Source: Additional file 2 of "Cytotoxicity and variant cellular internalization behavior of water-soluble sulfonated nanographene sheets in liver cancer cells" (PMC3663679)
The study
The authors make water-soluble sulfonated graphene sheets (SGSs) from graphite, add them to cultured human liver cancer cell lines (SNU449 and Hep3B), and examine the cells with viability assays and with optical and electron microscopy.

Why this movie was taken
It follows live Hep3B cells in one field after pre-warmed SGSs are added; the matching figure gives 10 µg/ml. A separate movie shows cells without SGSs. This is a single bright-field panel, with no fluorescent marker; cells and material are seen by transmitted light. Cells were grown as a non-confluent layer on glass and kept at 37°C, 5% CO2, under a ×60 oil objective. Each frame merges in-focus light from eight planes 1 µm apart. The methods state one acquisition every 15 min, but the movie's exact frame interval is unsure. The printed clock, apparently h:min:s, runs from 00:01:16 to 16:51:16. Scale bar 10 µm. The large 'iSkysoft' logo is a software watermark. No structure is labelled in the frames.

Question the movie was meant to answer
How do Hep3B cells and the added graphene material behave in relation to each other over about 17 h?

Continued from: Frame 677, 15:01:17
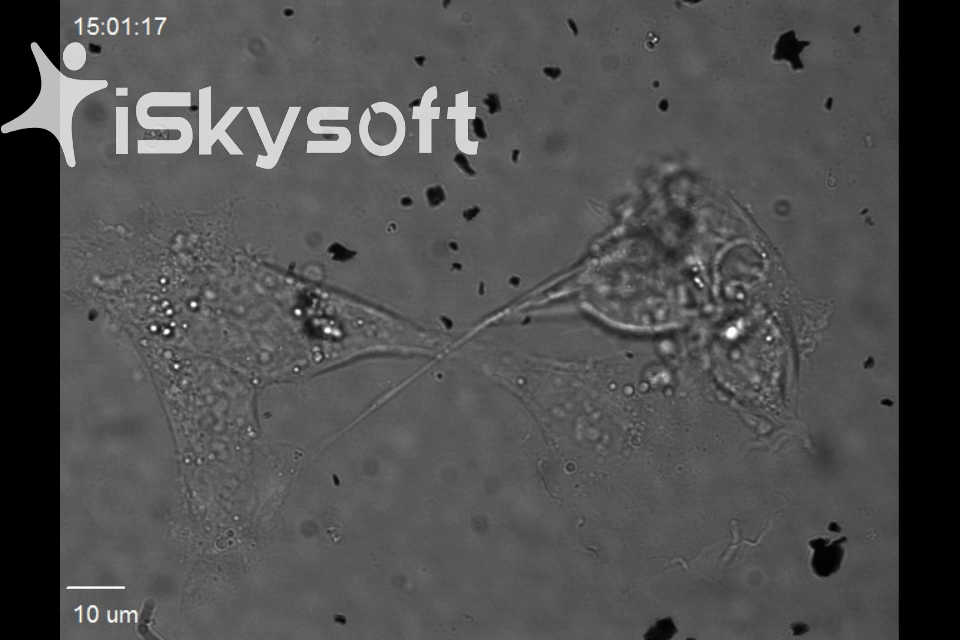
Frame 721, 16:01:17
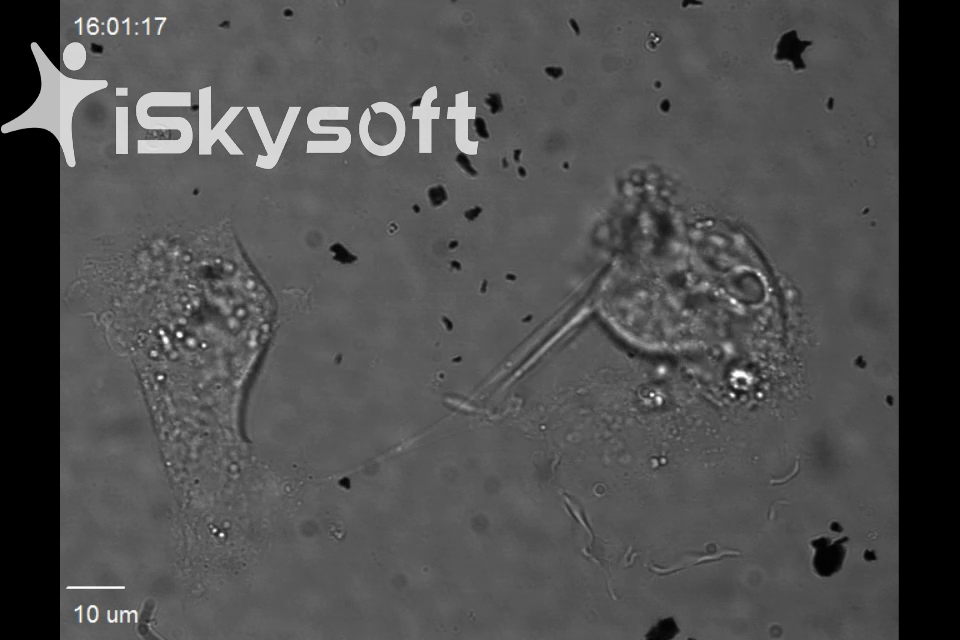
The left-hand Hep3B cell lets go of the gap. Its connection narrows to a thin strand by 15:51 and is gone by 16:01, leaving a steep, thickened margin, as expected when contraction overcomes the last adhesions or contacts. The lower sheet's taut concave edge fades too, consistent with released tension. The compact cell's process persists but shifts downward and ends in a folded tip with a fine thread beyond, probably a retraction fibre, so it was a separate process rather than part of one continuous bridge.

The two SGS aggregates move back about 18 µm with their droplets, staying in the cell through this large retraction. This is strong support for uptake or firm coupling. They blur and fade while SGS pieces on the glass stay sharp, so the shortened cell has probably thickened and lifted them.

In the right-hand group, the granular cell rounds by 15:11, then flattens into a thin, granular sheet by 16:01, so that thickening was reversible. The vacuole shrinks from about 9 to 7 µm, perhaps losing fluid, without visible carbon. The globules gather into a projecting, bleb-like cluster, leaving local injury possible, while lower folds re-form.

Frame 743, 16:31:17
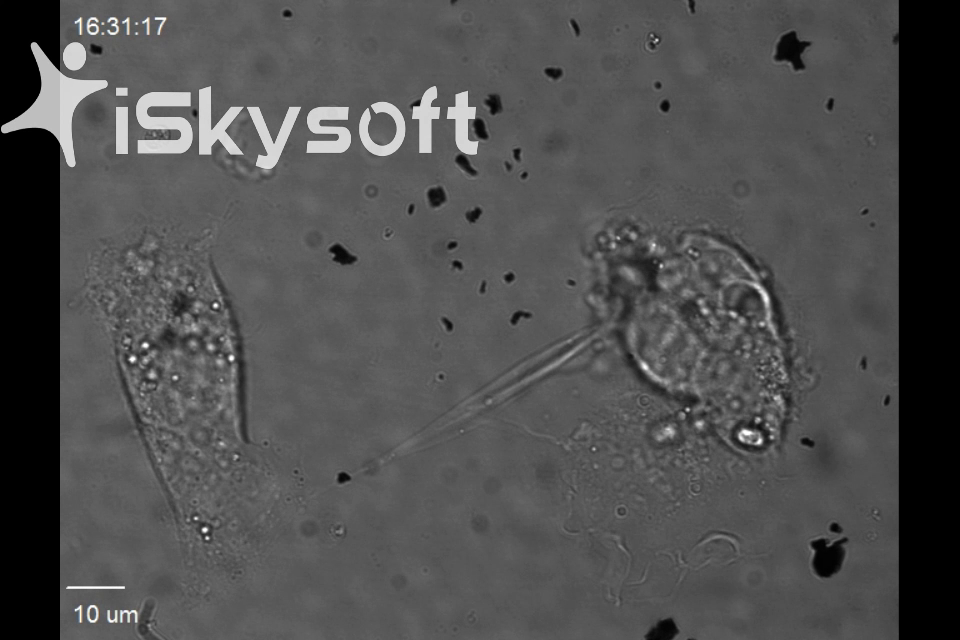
The left-hand Hep3B cell finishes pulling out of the gap and becomes a narrow, elongated cell with taut margins on both sides, as expected when contractile tension is borne by a few adhesions. Its two SGS aggregates shift about 7 µm with the retreating body and stay among the now more scattered droplets, again favouring uptake or firm coupling.

The compact cell's folded process tip is gone by 16:11. A thicker, tapered process then follows the line of the fine thread, reaching some 20 µm farther by 16:31, where its thick part ends beside a stationary SGS piece. The thread was therefore probably a thin continuation of the process, not simply a retraction fibre; contact with the carbon may be chance.

In the right-hand group, the granular sheet contracts into a thick, smooth-edged mass, while its vacuole loses its round outline, probably squeezed against the margin. The globules draw back about 8 µm toward the body. That suggests a reversible protrusion, although injury remains possible. Below, the thin lamella withdraws but ruffles again.

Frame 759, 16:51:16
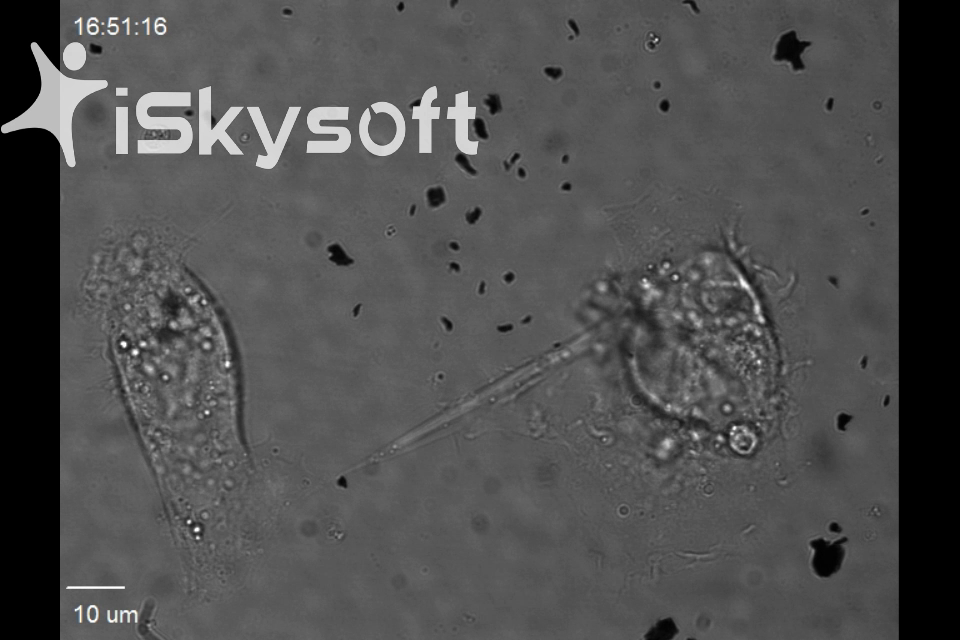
The right-hand Hep3B cells go on contracting while staying anchored. Their thick mass shortens and its upper corner pulls in, and by 16:41 fine, branching threads and a faint thin lamella fringe the margin. These are probably retraction fibres mixed with fresh ruffles. The globules sink roughly 7 µm toward the process base, supporting a reversible protrusion, although injury is not excluded. The vacuole, still outlined at 16:41, is hard to trace by 16:51 and never visibly held carbon. The lower lamella's loops flatten into faint lines as ruffling subsides.

The tapered process stays straight, now with small granules along it, and a faint continuation passes the SGS piece without moving it, so contact was probably chance.

The left-hand cell draws in its upper corner, leaving fine straight fibres, yet keeps both aggregates among its droplets. After 17 h, loose SGSs still drift while this pair stays with its cell: uptake or firm coupling is likely, but internalization is unproven. Contraction is marked, but no cell visibly breaks apart.

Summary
Hep3B cells move by balancing actin-driven spreading, adhesion to the glass and actomyosin contraction. At 00:01 two thin, well-spread groups faced each other, with highly refractile vesicles, probably lipid droplets, in their cytoplasm. SGS aggregates arrived mainly in the first two hours, probably by settling, and smaller pieces kept collecting until about 14 h, while the cell edges kept ruffling. The groups seemed to join by about 01:31. The connection was then rebuilt repeatedly: a broad lamella until about 09:00, a narrow tether by 10:51 and a wider bridge by 13:31. It narrowed by 15:01 and was gone by 16:01. A separate process from the compact right-hand cell crossed the gap and persisted.

One aggregate at a boundary in the left-hand group crossed the droplet arc by 05:51. From about 08:41 two aggregates moved with that cell's droplets, including about 18 µm back during its retraction between 15:01 and 16:01. By 16:51 the cells were narrower, thicker and bounded by taut margins. They remained attached, with no visible breakup.

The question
The movie answers this partly. The cells do not visibly avoid or clear the SGSs, and most aggregates stay on the glass or drift. Some contacts are brief: the first large aggregate slid off its cell between about 00:11 and 00:51. One pair instead stays with the left-hand cell's droplets from 08:41 to 16:51, through turning, transport and retraction. This strongly favours uptake or firm coupling to the cell, but merged planes cannot separate inside from on top, and no engulfment was seen. The spread cells at 06:41 argue against rapid, widespread toxicity. The contraction at 15:01–16:51 leaves later harm open. The globules are weak evidence for harm by SGSs, because they were there in the first frame. In the movie without SGSs, two cells stay spread and ruffling for about 17 h without comparable retraction, but one field of each cannot attribute the difference to SGSs.

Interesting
1. Droplets gather around the carbon: the left-hand cell's arc collapses onto it by 08:41, and they then travel together. They might share transport toward the nucleus, or the carbon might sit in a nearby lysosome. The co-movement is clear; the mechanism is a guess. Lipid-droplet, LAMP1 and membrane labels with confocal sections, plus nocodazole to remove microtubules, would test it.

2. The cells shift from spread to contracted, mostly after 11 h. SGS contact, light exposure or ordinary motility could cause this. The change is clear, its cause unknown. Measuring spread area in many cells with and without SGSs and at different light doses, with blebbistatin to inhibit myosin, would separate these.

3. One clear vacuole lasts about 11 h. Ruffles at the right-hand margin at 05:31–05:41 are followed by a cluster of clear vesicles at 05:51, and one about 7 µm wide remains by 06:41. It stays traceable to 16:41, whereas a ring-like vesicle of about 6 µm in the left-hand group vanishes within 10 minutes after 03:31. Neither visibly holds carbon. Ruffling first suggests macropinosomes (moderate confidence); why one persists is unknown. Fluorescent dextran, endosome markers and EIPA, which blocks macropinocytosis, would test this.

